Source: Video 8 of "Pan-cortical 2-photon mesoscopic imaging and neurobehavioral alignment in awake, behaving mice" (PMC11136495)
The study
The authors build headposts, curved cranial windows and mounts for 2-photon calcium imaging across much of the mouse cortex at single-neuron resolution, while filming the head-fixed, awake mouse on a running wheel.

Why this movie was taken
It is an example session from the upright "dorsal mount". Excitatory neurons express GCaMP6s (brighter when calcium rises). Opening: headpost, fixed brain, coloured Allen atlas outlines and imaged field (dashed box; 5 mm marked). Then, left: 5 x 4.62 mm field, front of mouse at top, left hemisphere at left; central vertical dark band is the midline sinus; thin horizontal black lines are seams between scan strips. Top centre: enlarged dashed box. Bottom centre: left-face video. Right: z-scored activity (blue low, green intermediate, yellow high), with cells sorted by Rastermap, PC1 or PC2; below, whisker motion energy (blue), pupil diameter (grey), walk speed (red). Red arrowheads are the authors' time marks. Acquired at 1.62 Hz, three-frame running average, 100 s shown at 3x speed; time bar 25 s.

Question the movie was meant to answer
How, if at all, does activity across dorsal cortex relate to the mouse's spontaneous movements and pupil size?

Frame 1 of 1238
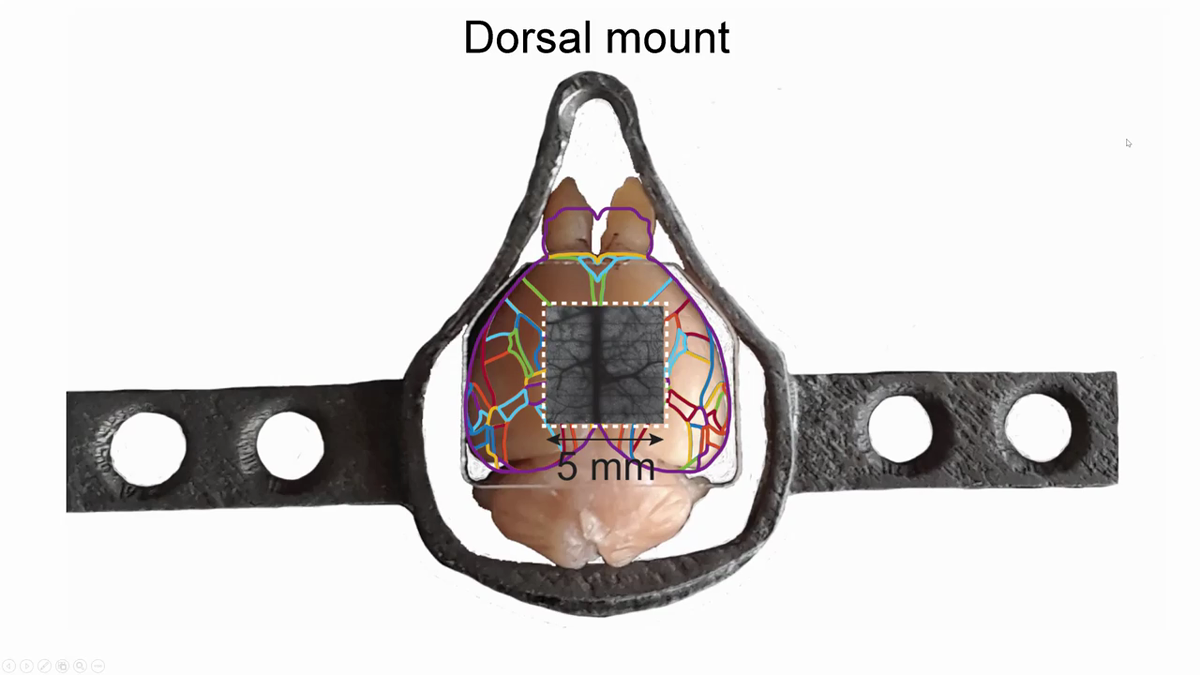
The system is the dorsal cortex of an awake mouse, a sheet in which excitatory neurons of many areas exchange signals across and between hemispheres. The imaged field straddles the midline between the olfactory bulbs and cerebellum, so by its place on the atlas it should take in medial motor, limb and trunk somatosensory, and retrosplenial cortex of both sides, and probably some parietal or anterior visual cortex. When these neurons spike, calcium enters through voltage-gated channels and GCaMP6s brightens, then fades over a second or more, so the signal follows bouts of firing rather than single spikes. From other work, running and whisking recruit motor commands and sensory feedback, while noradrenaline and acetylcholine shift cortical excitability with arousal, which pupil diameter partly tracks. The experiment asks how far activity of individual neurons across these areas follows such spontaneous changes in behavior and arousal.

No living activity can be read yet: the brain shown is fixed, and the inset serves as a map. The inset does show the midline sinus with branching surface vessels running over both hemispheres, dark because blood lacks GCaMP and absorbs light, which will also hide some neurons beneath. Behavioral state is still unknown.

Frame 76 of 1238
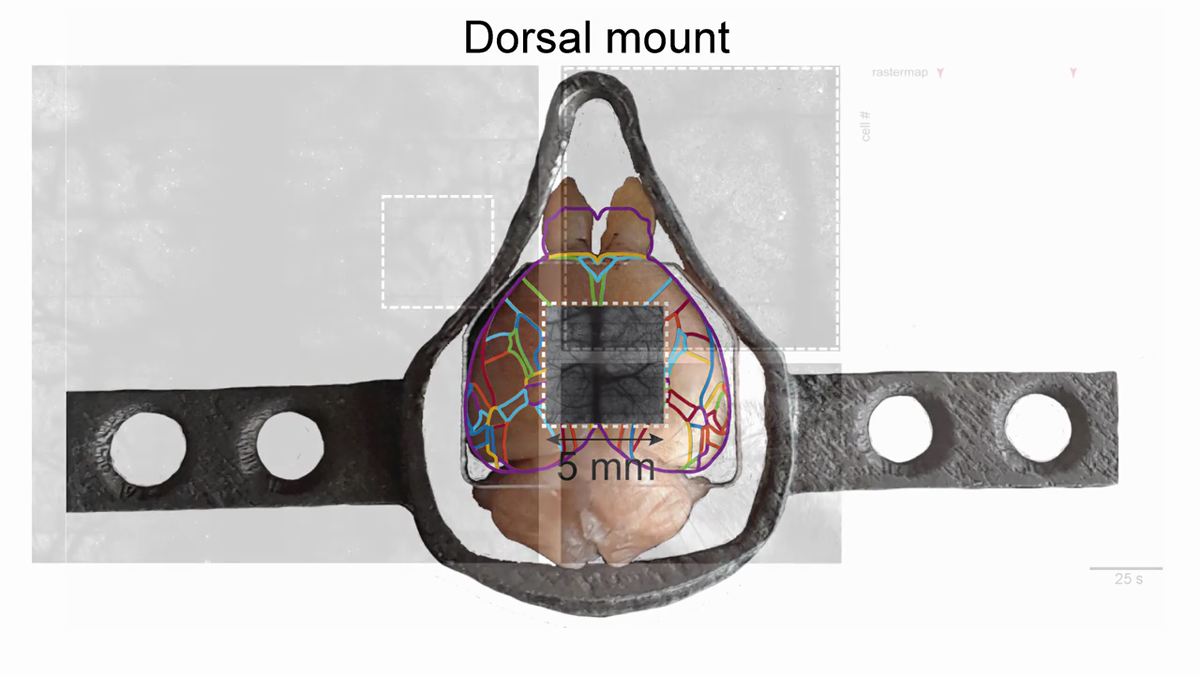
The living cortex is only beginning to come into view. The session is fading in over the fixed brain, so the apparent brightening is a video transition and does not report rising calcium.

Small bright points, probably cell bodies of GCaMP6s-expressing excitatory neurons, already stand out in both hemispheres, on either side of the dark midline sinus and between shadowed vessel branches. Their scatter suggests that neighbouring neurons differ strongly in calcium or in the amount of indicator they carry. A single blended view cannot separate the two: an active neuron should brighten and fade over seconds, whereas one with heavy expression or poor health would stay bright.

The patch chosen for enlargement is about 1 mm wide and lies in the right hemisphere, lateral to the midline, probably in motor or limb somatosensory cortex. No activity or behavior traces are readable yet, so nothing can be said about the mouse's state.

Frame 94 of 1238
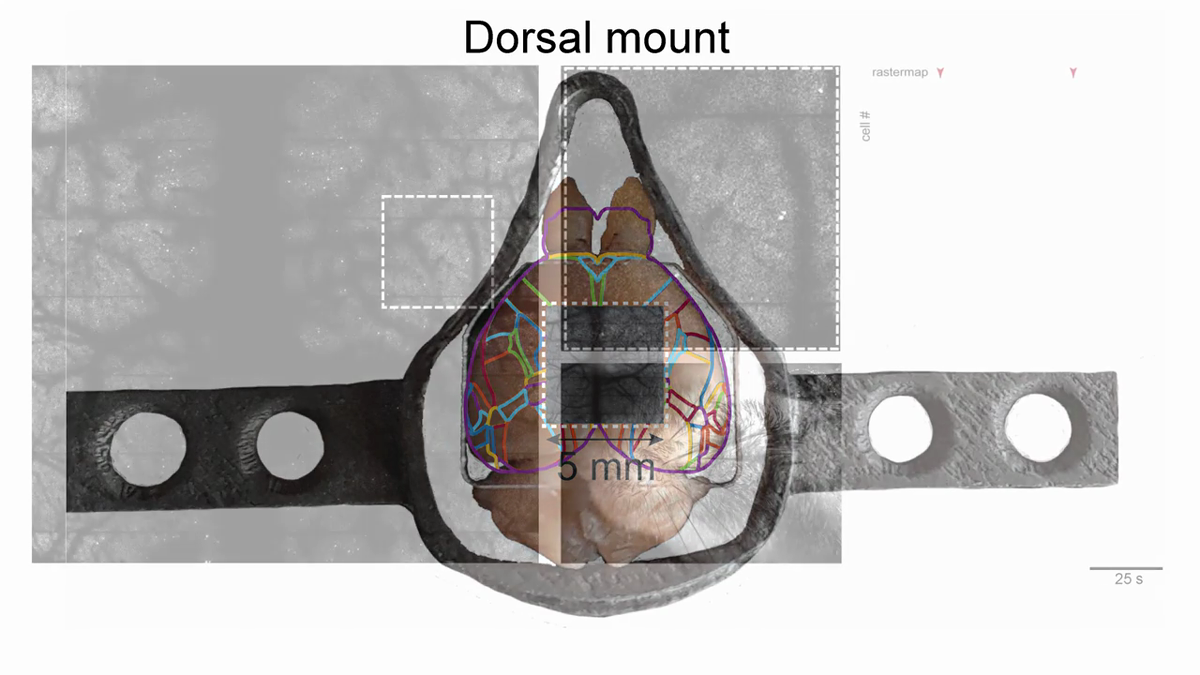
The cortex shows no readable change in activity. The living session is still replacing the fixed brain on screen, so the deepening contrast does not report calcium rising or falling.

What emerges is how the tissue is supplied. Surface vessels branch across both hemispheres beside the broad midline sinus, probably including veins that drain into it, and leave islands of GCaMP6s-labelled neuropil and cell bodies between them. Neurons are therefore sampled unevenly, and a dark patch need not mean silent cortex. In the enlarged right-hemisphere patch, a few very bright points cluster beside a vessel shadow. They and the scattered points near the midline keep their places and relative brightness throughout because one still image of the cortex is being blended in, so this steadiness cannot tell firing neurons from strongly labelled ones.

The mouse's fur and whiskers are also becoming visible, but movement and pupil size cannot yet be judged, so cortex and behavior cannot be linked.

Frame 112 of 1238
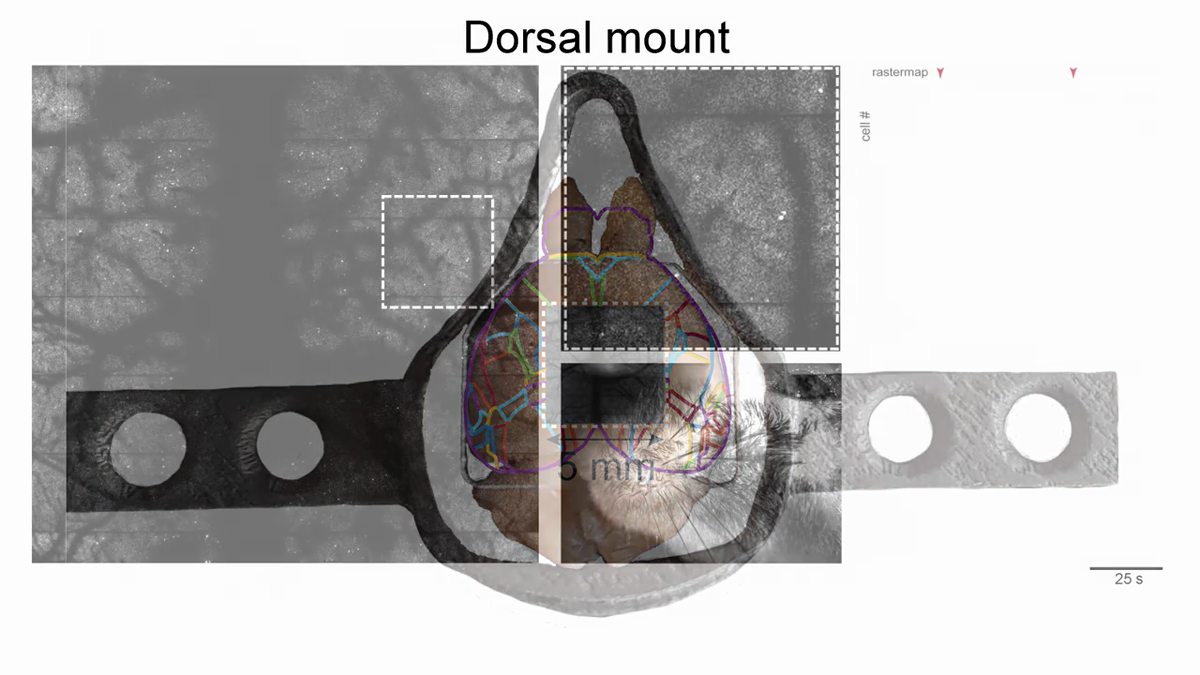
The cortex shows no change of its own here: a single still image of it is gaining contrast as the fixed brain fades, and the two blended pictures account for the whole change in brightness. The GCaMP6s-bright cell bodies, including those dotted along the front half of the field on both sides of the midline sinus, therefore have to hold their places and relative brightness. Their steadiness says nothing about whether they are firing or only strongly labelled.

In the enlarged right-hemisphere patch, a point at its front, lateral corner now stands out more, while the cluster beside the vessel was visible throughout. Improving contrast has uncovered this point; it is not a calcium rise. Bright cells like these are the ones to follow once the session runs, because an active neuron should brighten and fade over seconds and a heavily labelled one should not.

The mouse's face and whiskers are clearer, but they come from a still image too, and the activity and behavior traces are empty, so its state remains unknown.

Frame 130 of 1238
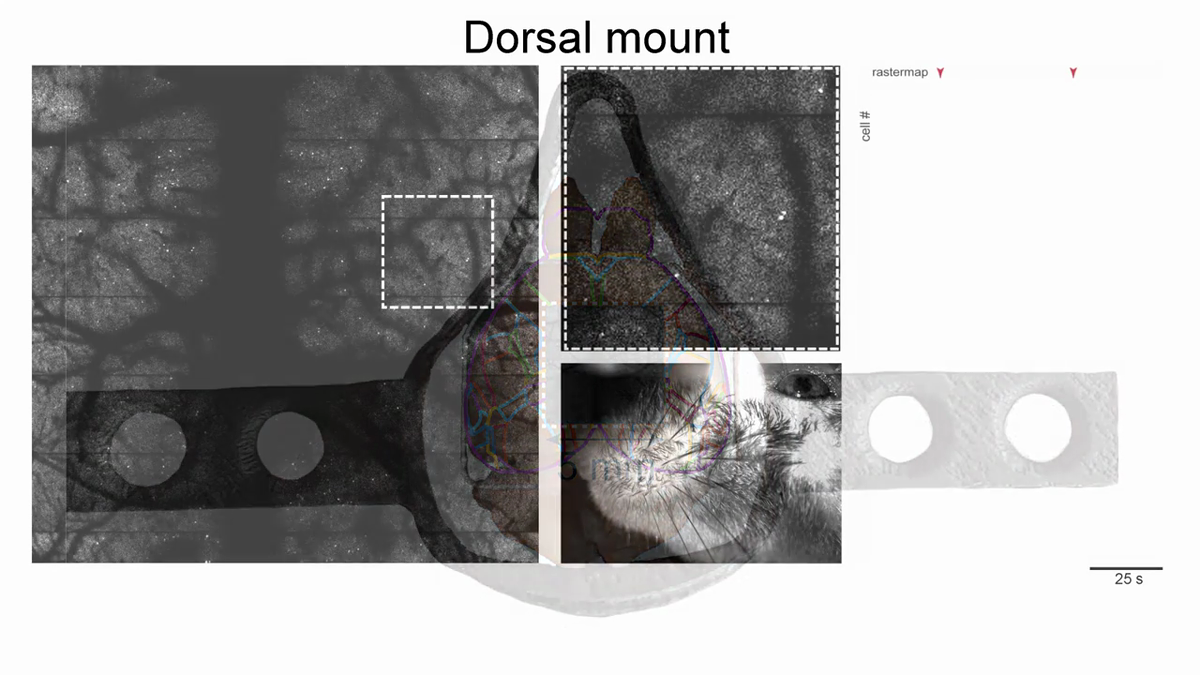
The cortex is still represented by one held image, so no firing change can appear: the same GCaMP6s-bright cell bodies persist on both sides of the midline sinus, and the vessel-bounded islands of labelled tissue only gain contrast.

The point at the front, lateral corner of the enlarged patch is as bright relative to its neighbours as before, as a still image requires. Whether it and the vessel-side cluster are firing or heavily labelled has to wait for live imaging.

The mouse's eye is now clearer behind the whisker pad, giving a view of the two facial readouts: whisking, and the pupil as a partial index of arousal. The face is held still as well, so the absence of whisking or pupil change is not evidence of a resting mouse, and behavioral state remains unknown.

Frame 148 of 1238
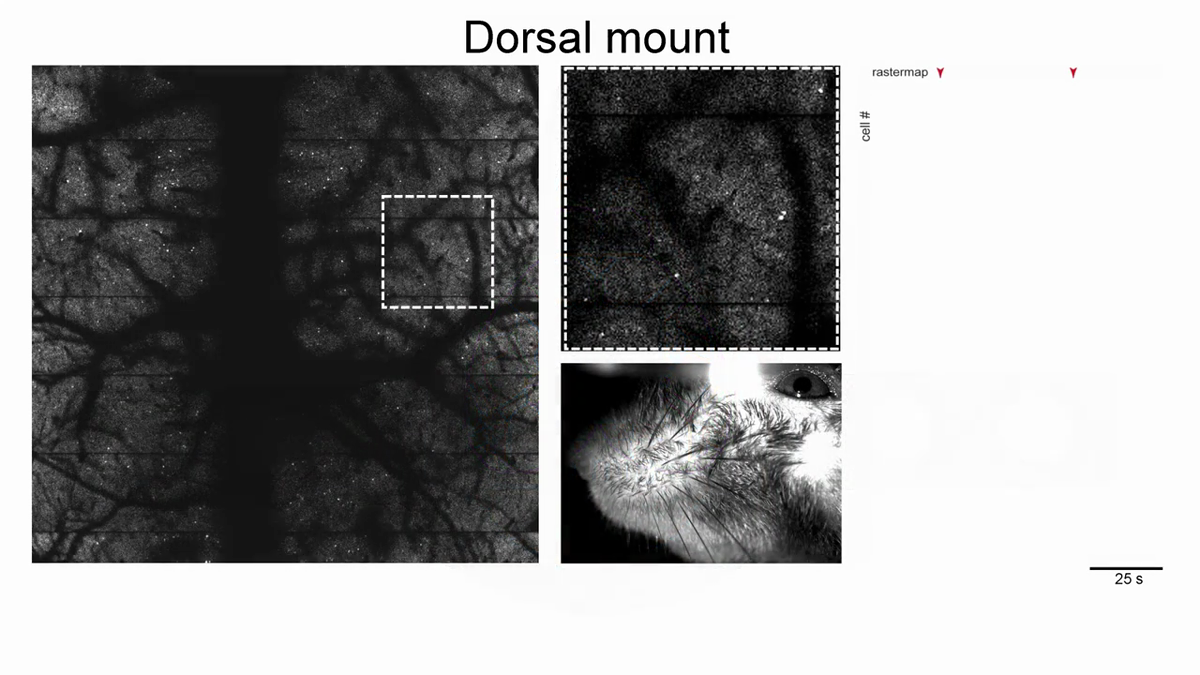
The dorsal cortex shows no firing change as the fade finishes: the same held image of GCaMP6s-bright cell bodies remains on both sides of the midline, and the general darkening is only the fixed-brain image leaving. With the activity and behavior traces still empty, this serves as a reference view against which later transients can be judged.

The rear half of the field is now unobscured. Large branching vessels, probably veins draining into the midline sinus, converge on it from both hemispheres about halfway back. Their shadows widen the dark midline there, so medial cortex, probably including part of retrosplenial cortex, will contribute fewer recorded neurons. Bright cell bodies are also scattered behind these vessels, but the most conspicuous ones lie in front, near the midline. That could reflect regional firing, labelling or optical access, which a still view cannot separate.

The mouse's eye is open and its dark pupil can be made out, but dilation or whisking could not show in a held image.

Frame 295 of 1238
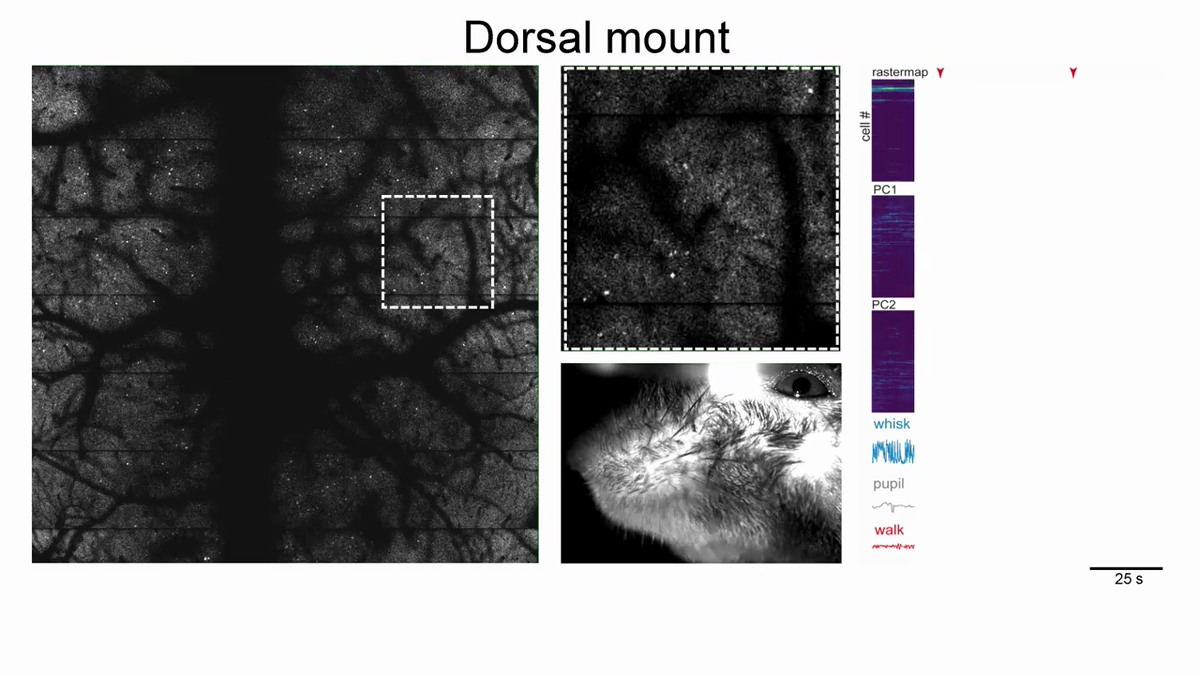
The cortex is now running live, and different small sets of neurons fire in turn while most stay quiet. In the enlarged right-hemisphere patch, the cells beside the lateral vessel lose much of their GCaMP6s signal over several seconds, while others toward its rear, medial part brighten from about 8–10 s. This exchange between neurons under a millimetre apart fits independent bursts of firing rather than brain movement or a shared blood-flow change, which should affect neighbours together. So the vessel-side cluster was largely active cells; the point at the front, lateral corner remains bright, still compatible with heavy labelling.

Across the recorded population, a narrow Rastermap group stays active throughout the first 14 s or so, and scattered neurons toward one end of the PC1 order fire on and off, but no broad wave appears. Meanwhile the mouse's whisking motion energy swings rapidly between low and moderate values, with walking near baseline and the pupil small; its one brief dip, at about 6.5 s, is a partial eye closure rather than a constriction. Whisking while nearly stationary, then, does not bring widespread activation here. Probably locomotion or a larger arousal shift is needed, which the rest of the session can test.

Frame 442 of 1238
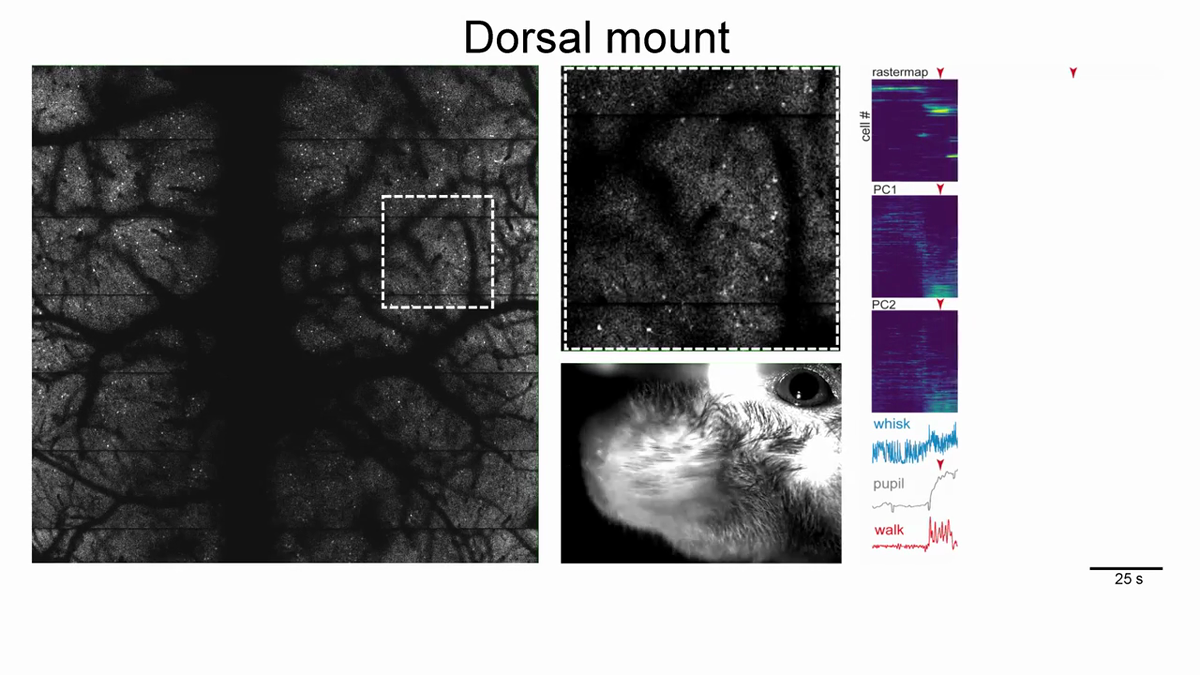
The cortex switches state around the moment the mouse starts to walk, about 19–20 s into the trace, and the switch begins before the wheel turns. From about 16 s neurons near the middle of the PC1 order fire, those at one end fall quiet by about 18 s, and the other end starts to rise, reaching its peak at about 22 s. That lead is longer than the roughly 2 s running average should create. In earlier recordings, cholinergic and noradrenergic axons, whisking and the pupil also rise before walking (PMC5105162, PMC10238096), so rising arousal or motor preparation probably starts the shift.

The pupil then dilates steeply, the eye widens, and whisking motion energy moves to a higher level. Activity is redistributed, yet the net GCaMP6s signal rises in both hemispheres, most toward the front near the midline and laterally about halfway back, probably motor and limb or trunk somatosensory cortex. In the enlarged patch, bright cells more than double, then thin out as walking ends near 28 s.

Rastermap groups fire in sequence: the opening group stops, a small one fires just before walking, a strong one during it, and another from about 26 s. The front, lateral cell dims during the walk, favouring an active neuron over heavy labelling.

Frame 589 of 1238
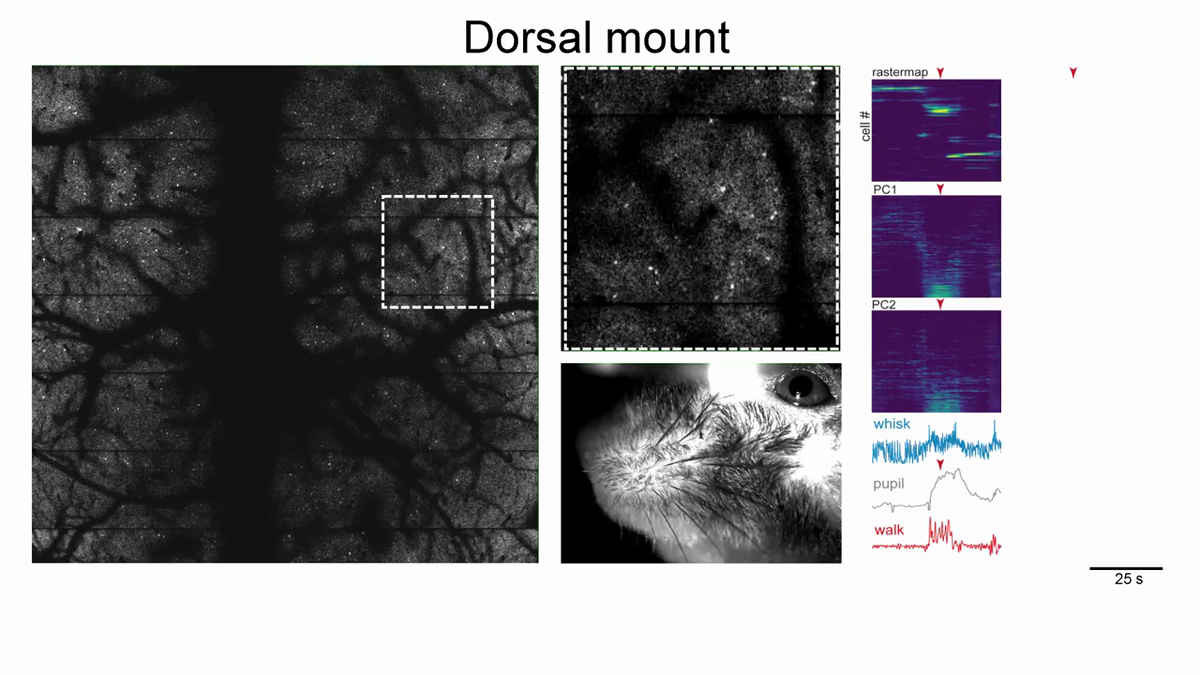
The cortex leaves its walking state without returning to its earlier pattern. Main walking has stopped by about 28 s, but raised whisking and small wheel movements continue to about 31 s. The active end of the PC1 order fades by about 32 s, as the strong mid-walk Rastermap group does. The pupil peaks near 30 s, then constricts for about 10 s, so the broad activation follows movement more closely than pupil size here. Both ends of the PC1 order are now weak: the neurons that walking quietened regain only about a third of their opening activity by 40 s, and the enlarged patch dims slightly below its opening level.

A narrow Rastermap group that began firing late in the walk stays active well after it, too long for GCaMP6s decay alone. These cells probably carry a post-movement, postural or lingering arousal signal, but one bout cannot separate these.

At about 42 s a smaller wheel movement comes with a sharp whisking burst, the tallest so far. In the enlarged patch almost as many cells light up as during the walk, mostly toward the lateral vessel, yet the PC1 rise and the pupil dilation each reach only about a quarter to a third of their first-walk size. Brief movement can therefore recruit local neurons strongly without restoring the earlier widespread state.

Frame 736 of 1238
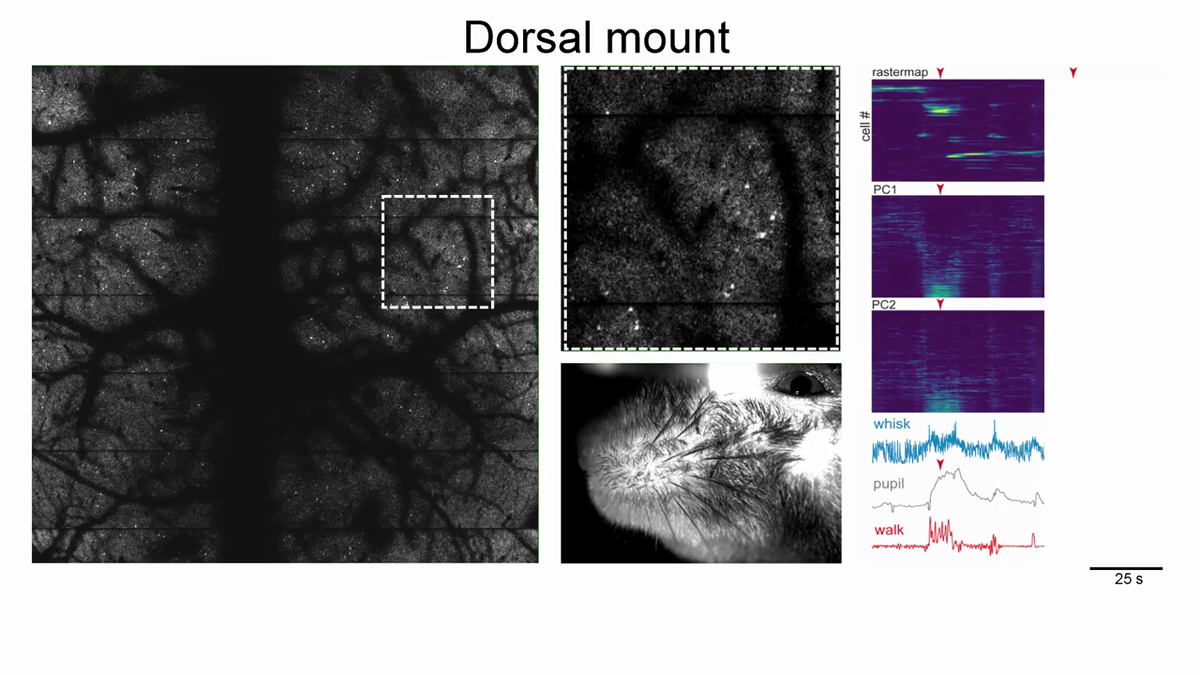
The cortex settles into its quiet state, and that state has active members of its own: from about 47 s the neurons silenced by the first walk begin firing again, reaching roughly three quarters of their opening level by 54 s while the mouse stands nearly still. They therefore seem to be cells that prefer stillness, not cells lost or shut off for good. Meanwhile the walking-active end of the PC1 order is silent, and many cells in the enlarged patch lose the GCaMP6s signal they gained at 42 s.

At about 56 s a short walk reverses this balance. The stillness-preferring neurons drop by about half, a weak PC1 band appears at the other end, and cells beside the lateral vessel and others toward the rear of the patch brighten, several remaining bright after walking ends. The eye half closes for a moment, then the pupil dilates slightly, about a quarter as much as in the long walk.

Short walks thus bring weaker population recruitment and smaller arousal changes than the long one, perhaps because motor drive and neuromodulator release had less time to build. The late-walk Rastermap group weakens after 42 s, then strengthens again during the stillness, making a purely movement-locked signal unlikely. The opening Rastermap group stays silent.

